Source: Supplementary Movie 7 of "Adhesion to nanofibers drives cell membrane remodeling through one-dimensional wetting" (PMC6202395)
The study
The authors infect cultured human umbilical vein endothelial cells (HUVEC) with meningococci, which stay outside the cells and carry long, thin, retractile fibres called type IV pili. They image the host plasma membrane and test what the pili and the host actin cytoskeleton do in shaping it.

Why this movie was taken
It tests a pilT mutant, which makes type IV pili but cannot retract them; wild-type bacteria were filmed in the same way. The live HUVEC expresses GFP-F (farnesylated GFP), a plasma membrane marker. It is shown in inverted contrast, so more GFP-F signal looks darker. The bacteria carry the near-infrared protein iRFP, but only the GFP-F channel could be recorded at this speed, so the bacteria themselves are not shown. The yellow ellipse marks where 2 bacteria were located just before recording. Single panel, oblique illumination, about 0.16 s between frames, clock from 0 to 10.08 s. Scale bar 2 µm.

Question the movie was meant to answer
What does the host membrane look like around bacteria that cannot retract their pili, and does it change over these seconds?

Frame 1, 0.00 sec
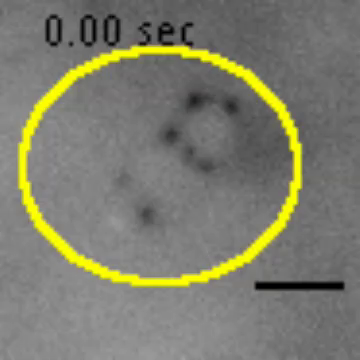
The endothelial plasma membrane is already locally reorganised next to the bacteria. GFP-F, anchored by its farnesyl tail in the inner leaflet, reports where host membrane is concentrated. In this frame it gathers into about five puncta, partly joined, that outline most of a ring roughly 1.5 µm across, with a pale centre just under 1 µm wide. From other work, a single meningococcus is about 1 µm wide, so the pale centre probably marks one unlabelled bacterium with host membrane rising around its sides. A fainter pale patch of similar size lies between the ring and two outlying, weaker puncta. It could mark the second bacterium, flanked by puncta of both groups, though without the iRFP channel neither assignment can be confirmed. Each punctum, near the resolution limit in width, could be a membrane protrusion seen end-on or a short fold; one frame cannot tell these apart, and clustered vesicles are also possible. In other endothelial cells, pilT-mutant meningococci still raise thin membrane tubes, though fewer than wild type (PMC12647851), which favours protrusions.

Meningococci normally adhere through type IV pili, fibres a few nanometres thick and often micrometres long, which bind endothelial receptors. The PilT motor disassembles pili from the base, and this retraction can pull on whatever they hold. The pilT mutant keeps the fibres but loses that pull, so the membrane here was deformed without retraction. The next seconds test whether these structures stay put, or whether host membrane still moves when bacteria cannot pull, through actin, thermal fluctuation or adhesion along the fibres.

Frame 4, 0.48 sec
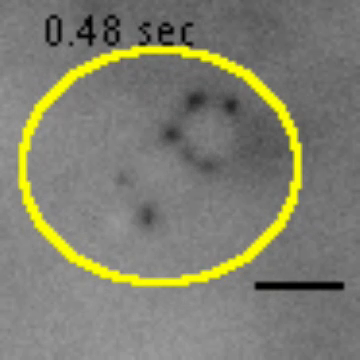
The endothelial membrane holds its shape beside the bacteria: over this half second every GFP-F punctum around the ring, and the two outlying ones, keeps its place. Faint membrane links between puncta soften, and the weakest outlying punctum dims and returns, but these changes are no larger than frame-to-frame flicker, which slight focus changes could also cause.

This stillness makes freely diffusing vesicles less likely, since they would probably have shifted by a visible distance; docked vesicles remain possible. The puncta are more likely protrusions or folds anchored at their base and perhaps held along their length by adhesion to pili or the bacterial surface.

In related Neisseria, pilus retraction runs at roughly 1 µm/s, fast enough to displace attached membrane noticeably in this time, so the lack of movement fits the loss of PilT. Actin-driven growth is usually slower, and half a second is too short to exclude it.

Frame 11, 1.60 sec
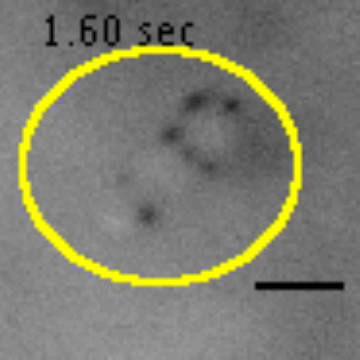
The endothelial membrane again keeps its arrangement: the ring puncta and the stronger outlying one stay within about 0.1 µm of where they were, without lasting extension, merging or loss. The weakest outlying punctum becomes fainter toward the end, but it has flickered before, so this is not clear evidence of membrane withdrawing.

The persistence is informative because lipid-anchored proteins typically diffuse at around 1 µm²/s, so individual GFP-F molecules could probably enter and leave these sites within this interval. The puncta therefore probably mark lasting membrane shape, with more membrane stacked in the light path, rather than a fixed patch of marker. Free, flexible protrusions might be expected to sway thermally; adhesion to unretracted pili or the bacterial surface, or internal actin, could restrain them, but GFP-F cannot distinguish these. Stability fits absent pilus pulling, though only the wild-type comparison can show that retraction makes the difference.

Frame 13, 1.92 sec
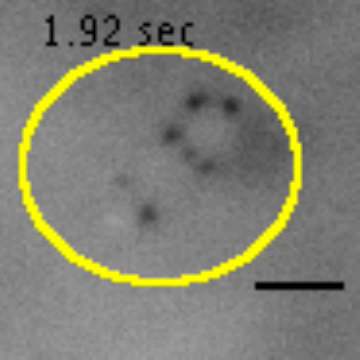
The endothelial membrane did not visibly rearrange over this third of a second: the puncta around the presumed bacterium keep their places, and the small changes in their outline and strength are within flicker. The weakest outlying punctum, which had faded by 1.60 s, is still present, so that fading was not a lasting withdrawal of membrane.

The gaps between puncta persist too, including the wide opening on the side away from the outlying puncta. A smooth membrane cup around the bacterium would probably give a more even rim, so the host membrane seems to be raised at a few separate sites. Those sites might be where pili, or bundles of them, contact the cell, but neither pili nor bacteria are visible here. The stillness continues to fit membrane held by static adhesion without PilT-driven pulling, while slow actin remodelling remains possible.

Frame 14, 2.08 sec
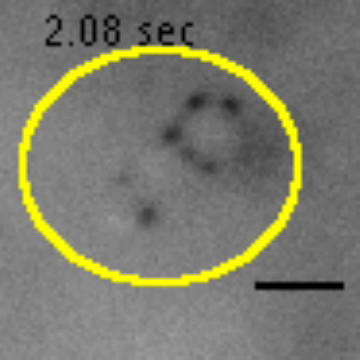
The endothelial membrane did not visibly rearrange in this 0.16 s: the puncta around the presumed bacterium and the two outlying ones keep their positions. Membrane between neighbouring ring puncta looks slightly more continuous, as it did at the start, but this is within flicker, so it does not show new folds forming. If the links are real, low membrane ridges may join the raised sites at their bases.

One earlier point needs softening: the ring's open side borders a broad, diffuse patch of GFP-F signal, present in both frames, so membrane there may be out of focus rather than absent, and an uneven or tilted cup around the bacterium remains possible.

A PilT-driven pull at about 1 µm/s would move attached membrane roughly 0.16 µm between these frames. That would stand out, because the compact puncta usually scatter by only about 0.02 µm from one frame to the next. This step therefore contains no pull at full retraction speed, although it is too short to say anything about rarer pulls.

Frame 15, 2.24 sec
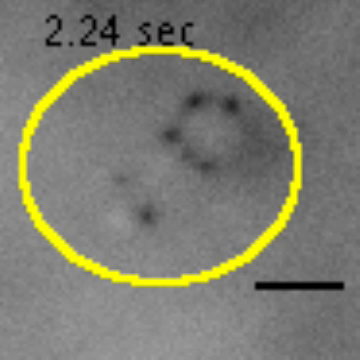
The endothelial membrane did not visibly rearrange in this 0.16 s. All five ring puncta and both outlying ones keep their places, and small differences in their outline, including a slightly sharper lower ring punctum, are within flicker. The link between the two puncta on the ring's side nearest the outlying pair looks fainter again, so the greater continuity at 2.08 s was not a ridge being built.

The ring's centre also stays paler than its rim, with no sign of GFP-F-labelled membrane gathering over the presumed bacterium, which is consistent with meningococci staying outside the cell. The diffuse signal beyond the open side persists with only a slight change in outline, so it could be out-of-focus raised membrane or simply a thicker part of the cell. The raised sites still behave as if held in place, probably by adhesion, an internal actin core, or both, and GFP-F alone cannot separate these.

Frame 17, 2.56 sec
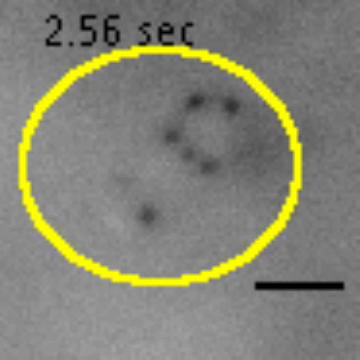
The endothelial membrane keeps the same arrangement beside the bacteria: all five ring puncta and the stronger outlying one stay in place over this third of a second, with no sustained shift that would suggest pulling or growth. The two puncta on the ring's side facing the outlying pair now look more distinct from each other, which supports separate raised sites there rather than one continuous fold, although their contrast has varied before.

The weakest outlying punctum fades over these frames to a barely visible smudge at the same site. At 2.56 s the whole cell also gives less GFP-F signal than just before, so a brief change in excitation or focus may contribute, and this is not evidence of membrane withdrawing. This punctum rises so little above its surroundings that an ordinary fluctuation, of a size the stronger puncta also show, is enough to make it almost disappear. A lasting loss would be needed to argue for retraction or a departing vesicle.

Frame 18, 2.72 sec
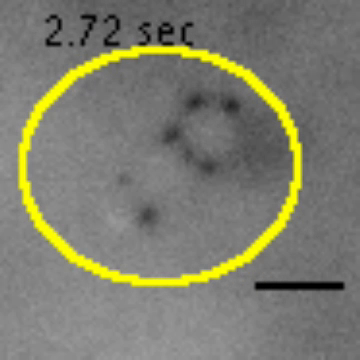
The endothelial membrane keeps its raised sites, and the weakest outlying punctum is back as a small, compact GFP-F spot where only a smudge remained 0.16 s earlier. Its return to the same place, as after its earlier dimming, argues against withdrawal of membrane or a departing vesicle. The cell as a whole also regains its usual GFP-F signal in this frame, so the dip probably reflects a momentary change in excitation or focus, with noise, more than any movement of this membrane.

The ring puncta and the stronger outlying one hold their positions, so there is still no sign of membrane being pulled. The smallest ring punctum now blends into a faint strand between its neighbours, which weakens the 2.56 s reading that this side consists of clearly separate raised sites; a low ridge joining them is equally plausible. The raised sites therefore behave as fixed anchor points, as expected if pili hold membrane without retracting.

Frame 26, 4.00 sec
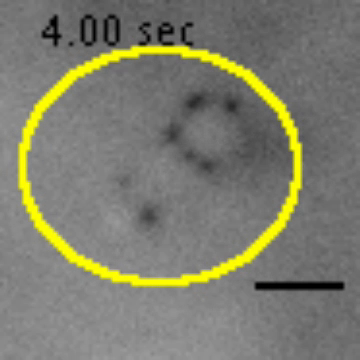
The endothelial membrane still holds its arrangement: over these 1.3 seconds the ring puncta and the stronger outlying one stay in place, with no protrusion lengthening, merging or disappearing. A pilus retracting at about 1 µm/s could have dragged attached membrane by nearly the ring's own width, so sustained pulling is absent here, as expected without PilT. Filopodia in other cells often extend at around 0.1 µm/s, so over the 4 seconds so far, fast sideways actin-driven growth should also have begun to show. Slower growth, or growth toward the viewer, could still be missed.

The weakest outlying punctum fades to a smudge at 3.36 s and is back at the same site by 3.52 s. The dip is no larger in absolute terms than the flicker of the strong ring puncta; it looks dramatic only because this punctum is so faint. It therefore does not show a less firmly held protrusion, and its prompt return fits membrane that stays anchored.

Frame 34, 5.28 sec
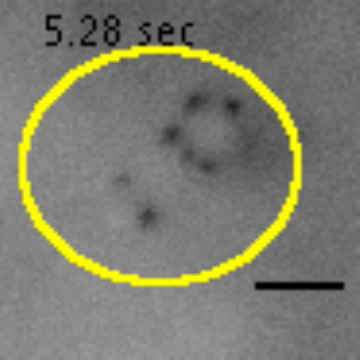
The endothelial membrane keeps the same raised sites through this 1.3 s. The four stronger ring puncta and the stronger outlying one stay in place, and the smallest ring punctum only alternates between a distinct spot and part of a strand. More than five seconds in, the membrane shows no sign of sustained pulling, as expected without PilT, and adhesion or internal actin could each be holding it.

The weakest outlying punctum is slightly fainter and more blurred around 4.5 s and is a compact spot at the same site by 5.28 s, but it never drops to the level of the surrounding membrane. The variation is within flicker, so it gives no evidence of a moving tip, of actin remodelling or of intermittent adhesion. It does show that this membrane, too, stays raised at a fixed site.

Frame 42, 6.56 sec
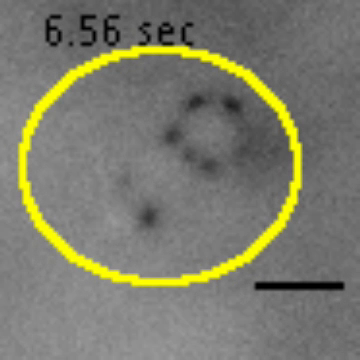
The endothelial membrane keeps its raised sites for another 1.3 s. The ring puncta and the stronger outlying one stay within about 0.1 µm of their places, and changes in the strands between ring puncta remain within flicker. In other cells, a thin membrane tube pulled out and then released usually retracts within seconds under membrane tension. If these puncta are protrusions, something probably resists that tension even though these bacteria cannot pull. Adhesion to static pili or the bacterial surface, or an internal actin core, could supply that support.

The two outlying puncta have by now crept together by about 0.04 µm from where they sat in the first seconds, in the same direction and without changing their spacing. So small a joint shift, not shared by the ring, is far slower than pilus retraction. It could be slow movement of the membrane or cortex under the pair, or of a bacterium they both touch. The weakest outlying punctum keeps its usual strength until about 6.4 s and dips only at 6.56 s, which is within flicker.

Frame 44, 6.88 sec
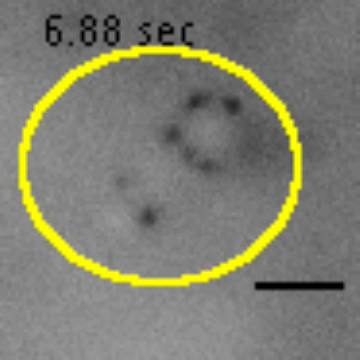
The endothelial membrane keeps its raised sites beside the bacteria, and the weakest outlying punctum returns to its usual strength, so the dip at 6.56 s was not a withdrawal. By 6.72 s its GFP-F signal is a small, compact spot again. At 6.88 s it remains faint but recognisable, within about 0.1 µm of its earlier place, a difference too small in single frames at this signal level to count as movement.

Another return to nearly the same site fits membrane that stays anchored, with focus and noise enough to explain the flicker of so weak a signal. Fresh membrane recruitment is not needed to explain it.

The ring puncta and the stronger outlying one hold their positions. The smallest ring punctum separates at 6.72 s and blends into a strand again at 6.88 s, as it has before. The endothelial cell thus still shows no sign of being pulled, consistent with loss of PilT, but what holds the membrane, adhesion or internal actin, remains unresolved.

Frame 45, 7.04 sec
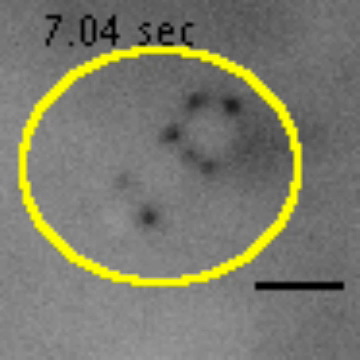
The endothelial membrane did not visibly rearrange in this 0.16 s: the five ring puncta and the stronger outlying one keep their places beside the presumed bacteria. The ring punctum nearest the outlying pair looks darker, with a faint extension away from the ring's centre. A membrane protrusion leaning outward could look like this, but a single frame at this contrast is not evidence of growth or pulling.

The weakest outlying punctum is still present at about the same strength as at 6.88 s, with only a slightly more diffuse outline, so its membrane has neither lowered nor gained. The lasting arrangement continues to fit static support, by adhesion or internal actin, without PilT-driven pulling.

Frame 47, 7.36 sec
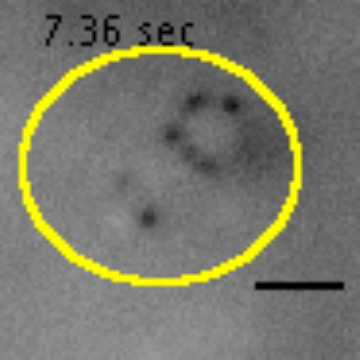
The endothelial membrane did not visibly rearrange over this third of a second: the ring puncta and both outlying ones keep their places, so there is still no sign of pulling. The faint outward extension on the ring punctum nearest the outlying pair shrinks by 7.20 s and is gone by 7.36 s, so it was flicker and not a growing protrusion. That punctum stays dark through 7.20 s and is back near its usual strength by 7.36 s.

By 7.36 s the lower ring punctum is broader and fainter, merging with the smallest one into a short strand. This could be a low ridge joining two raised sites, but the drop is a single-frame one within flicker, and it does not show that these sites differ in height or support. The weakest outlying punctum remains a faint smudge at its usual site, so its membrane has not withdrawn. Static adhesion and internal actin remain indistinguishable.

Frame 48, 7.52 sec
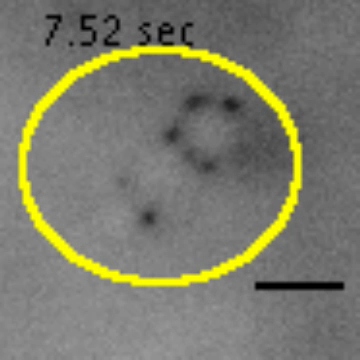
The endothelial membrane did not visibly rearrange in this 0.16 s: all five ring puncta and both outlying ones keep their places beside the presumed bacteria. The lower ring punctum, broad and faint at 7.36 s, is compact again at the same site, with the smallest one still a weak strand beside it. That broadening therefore came and went within flicker and was not membrane spreading along the rim.

The upper ring punctum nearest the outlying pair's side looks slightly more drawn out along the rim, but this too is within flicker and does not show membrane spreading. The weakest outlying punctum is small and faint but at its usual strength, so its membrane is still in place. The endothelial cell continues to show no pull, as expected without PilT.

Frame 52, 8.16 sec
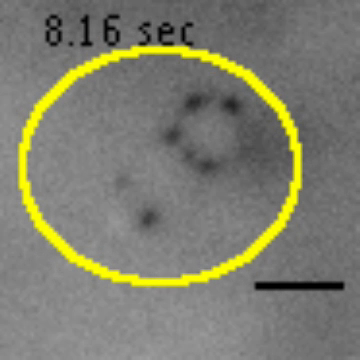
The endothelial membrane did not visibly rearrange over this 0.64 s: the ring puncta and the stronger outlying one stay within about 0.1 µm of their places. At about 1 µm/s, a retracting pilus could have dragged attached membrane by roughly half the ring's width, so the lack of movement again fits the loss of PilT, without showing whether adhesion or internal actin holds these sites.

The upper ring punctum nearest the outlying pair's side is drawn out along the rim at 7.84 s and compact by 8.00 s, with only a faint speck beside it at 8.16 s. GFP-F-labelled membrane is therefore not spreading steadily there, although a weak, unresolved fold between the two upper puncta remains possible. The weakest outlying punctum persists as a broader, faint smudge, so its membrane is still not lost. Its neighbour is also slightly paler at 8.16 s, so a small focus change may contribute here.

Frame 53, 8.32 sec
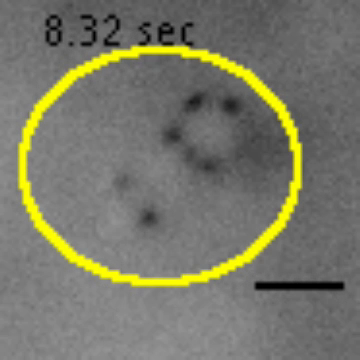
The endothelial membrane did not visibly rearrange in this 0.16 s: the ring puncta and both outlying ones keep their places beside the presumed bacteria. The faint speck between the two upper ring puncta is almost gone, and the punctum it adjoined is now compact and slightly elongated at the same site. This weakens my suggestion of an unresolved fold there, since the signal came and went within flicker.

The weakest outlying punctum is slightly more distinct, so its membrane still appears anchored. Several puncta look a little darker, but so does the surrounding cell, which makes a small change in illumination or focus likelier than fresh membrane gathering at every site at once. One step this short adds little by itself, but it extends the absence of visible pulling past eight seconds, as expected without PilT. Static adhesion and internal actin both remain possible supports.

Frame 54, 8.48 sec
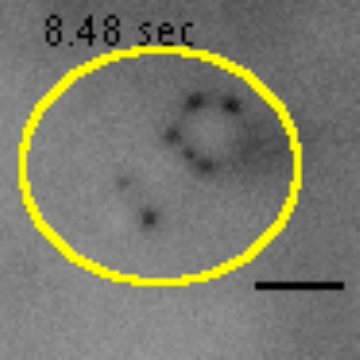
The endothelial membrane did not visibly rearrange in this 0.16 s: the ring puncta and both outlying ones stay at their sites beside the presumed bacteria, with no sign of pulling. The smallest ring punctum, a weak strand at 8.32 s, is again a distinct GFP-F spot between its neighbours. It has now reappeared at this site several times, so there is probably a separate small raised site here, close to the resolution limit, which blurs into the strand when contrast drops. A low ridge joining it to its neighbours is still possible.

The upper ring punctum that was elongated is now rounder, so that elongation was not membrane spreading along the rim. The weakest outlying punctum is compact and as strong as at any time so far, though still dimmer than the others, which fits membrane that remains anchored and has not been lost gradually. Static adhesion and internal actin are still equally plausible supports without PilT.

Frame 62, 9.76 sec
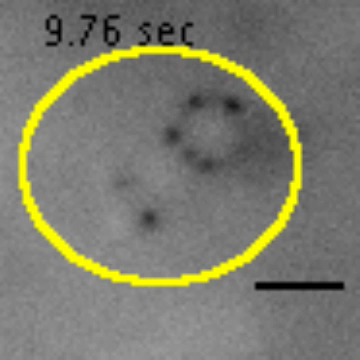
The endothelial membrane still holds its raised sites over these 1.3 seconds: the ring puncta and the stronger outlying one stay within about 0.1 µm of their places, with no sustained lengthening, merging or loss. The smallest ring punctum blurs into a strand and partly re-emerges. The weakest outlying one is a smudge around 9 s, briefly more compact at 9.60 s and diffuse again by 9.76 s, so neither shows a lasting change.

In neurons and glia, holding out a thin membrane tube takes about 15 to 30 pN (PMC3701085), while a single retracting gonococcal pilus can pull with up to 100 pN (PMC4449605). Without PilT that motor force is missing, so if these sites are protrusions, something passive or host-made must carry the load. Binding of membrane along static pili could repay the bending cost without any motor. Internal actin seems less likely to be essential: in another endothelial line, blocking actin polymerisation made the tubes around pilT-mutant meningococci longer, not shorter (PMC12647851). Actin is not visible here, so it could still steady tubes that adhesion has formed.

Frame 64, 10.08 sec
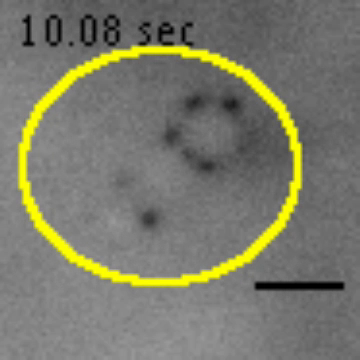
The endothelial membrane ends the recording with the arrangement it had at the start: five raised sites around the presumed bacterium and two outlying ones, all within 0.1 µm of their original places after ten seconds. The one lasting change is small: the two outlying puncta have crept together by about 0.07 to 0.08 µm, mostly since about 4 s and without the ring, as if both sat on the same slowly moving stretch of membrane or touched the same bacterium. In this last third of a second, the ring punctum nearest the outlying pair softens, the lower one looks more compact, and the weakest outlying punctum goes from a short streak to a smudge, all within flicker.

GFP-F-labelled membrane therefore stays concentrated beside bacteria that cannot retract their pili, so PilT-driven pulling is probably not needed to form or keep these structures. This agrees with the tubes, fewer than with wild type, seen around pilT mutants in another endothelial line (PMC12647851). Membrane adhering along static pili could do this, but the movie starts after they formed and shows neither pili nor actin.

Stillness shows no net movement, not absence of force, since balanced loads would also look static. Around the wild-type bacteria filmed in the same way, such membrane keeps changing shape over seconds, which fits retraction making it mobile.

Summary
Meningococci grip endothelial cells with type IV pili, and the PilT motor normally retracts those fibres and pulls on whatever they hold. Here the bacteria lack PilT, yet at 0.00 s GFP-F, anchored in the host plasma membrane, is already concentrated in five puncta around a pale centre, with two outlying ones nearby. The ring is about 1.5 µm across and its pale centre just under 1 µm, so it probably surrounds one unlabelled bacterium. The puncta, near the resolution limit in width, are probably thin protrusions, since pilT mutants raise membrane tubes on other endothelial cells (PMC12647851). Folds or docked vesicles are not excluded by these images.

Through 10.08 s the membrane keeps this arrangement without clear lengthening, merging or loss. The smallest ring punctum alternates between spot and strand, and the weakest outlying one flickers, but no more in absolute terms than the strong puncta. The two outlying puncta creep together by only about 0.07 to 0.08 µm. A farnesylated GFP fusion diffuses at about 1.3 µm²/s in cell membranes (PMC7793866), so GFP-F probably exchanges within seconds and the puncta likely mark lasting membrane shape. Adhesion along static pili could hold it. Internal actin seems less essential, because blocking actin polymerisation lengthened such tubes around pilT mutants (PMC12647851).

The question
Host membrane around bacteria that cannot retract their pili forms a small set of discrete raised or folded sites, and these stay nearly fixed for ten seconds. The frames at 0.00, 2.24, 6.56, 7.52 and 10.08 s show the same seven sites, apart from flicker in the faintest ones.

The movie answers clearly that membrane is concentrated here and does not reorganise on this timescale. The wild-type movie (Supplementary Movie 5), filmed in the same way, differs: its puncta and strands shift, join and fade within a second or so. Near the puncta, the GFP-F pattern after 9 s keeps about 0.96 of its short-term similarity here, but about 0.45 in the wild type. This fits pilus retraction making the membrane mobile, though it compares one recording of each. In Supplementary Movie 6, with cytochalasin D, the pattern also changes over seconds, so that mobility probably does not require actin polymerisation.

What the structures are and how they formed is answered only partly. Formation happened before recording, and pili, bacteria and actin are not visible. PilT is probably unnecessary for forming these structures.

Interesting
The membrane gathers at separate sites, not along an even rim. Each site could be where a pilus or bundle contacts the cell. I am fairly sure of the discreteness, but not of its cause, since a tilted cup could give an uneven rim. Three-dimensional super-resolution or electron microscopy with labelled pili would test it.

A second pale patch, similar in width to the ring's centre but fainter, lies between the ring and the outlying pair, and three puncta from both groups lie about 0.8 µm from its middle. It could mark the second bacterium, since pale bodies flanked by puncta are also what the wild-type movie shows. My confidence is low to moderate; recording the bacterial channel alongside would settle it.

The two outlying puncta move together, mostly after about 4 s, keeping their spacing while the ring shifts only about 0.02 µm. Slow movement of the underlying cortex, or of a bacterium they share, could cause this. The joint shift is fairly certain, its cause uncertain because it is below the resolution limit; tracking over minutes with a bacterial channel and actin inhibition would test it.

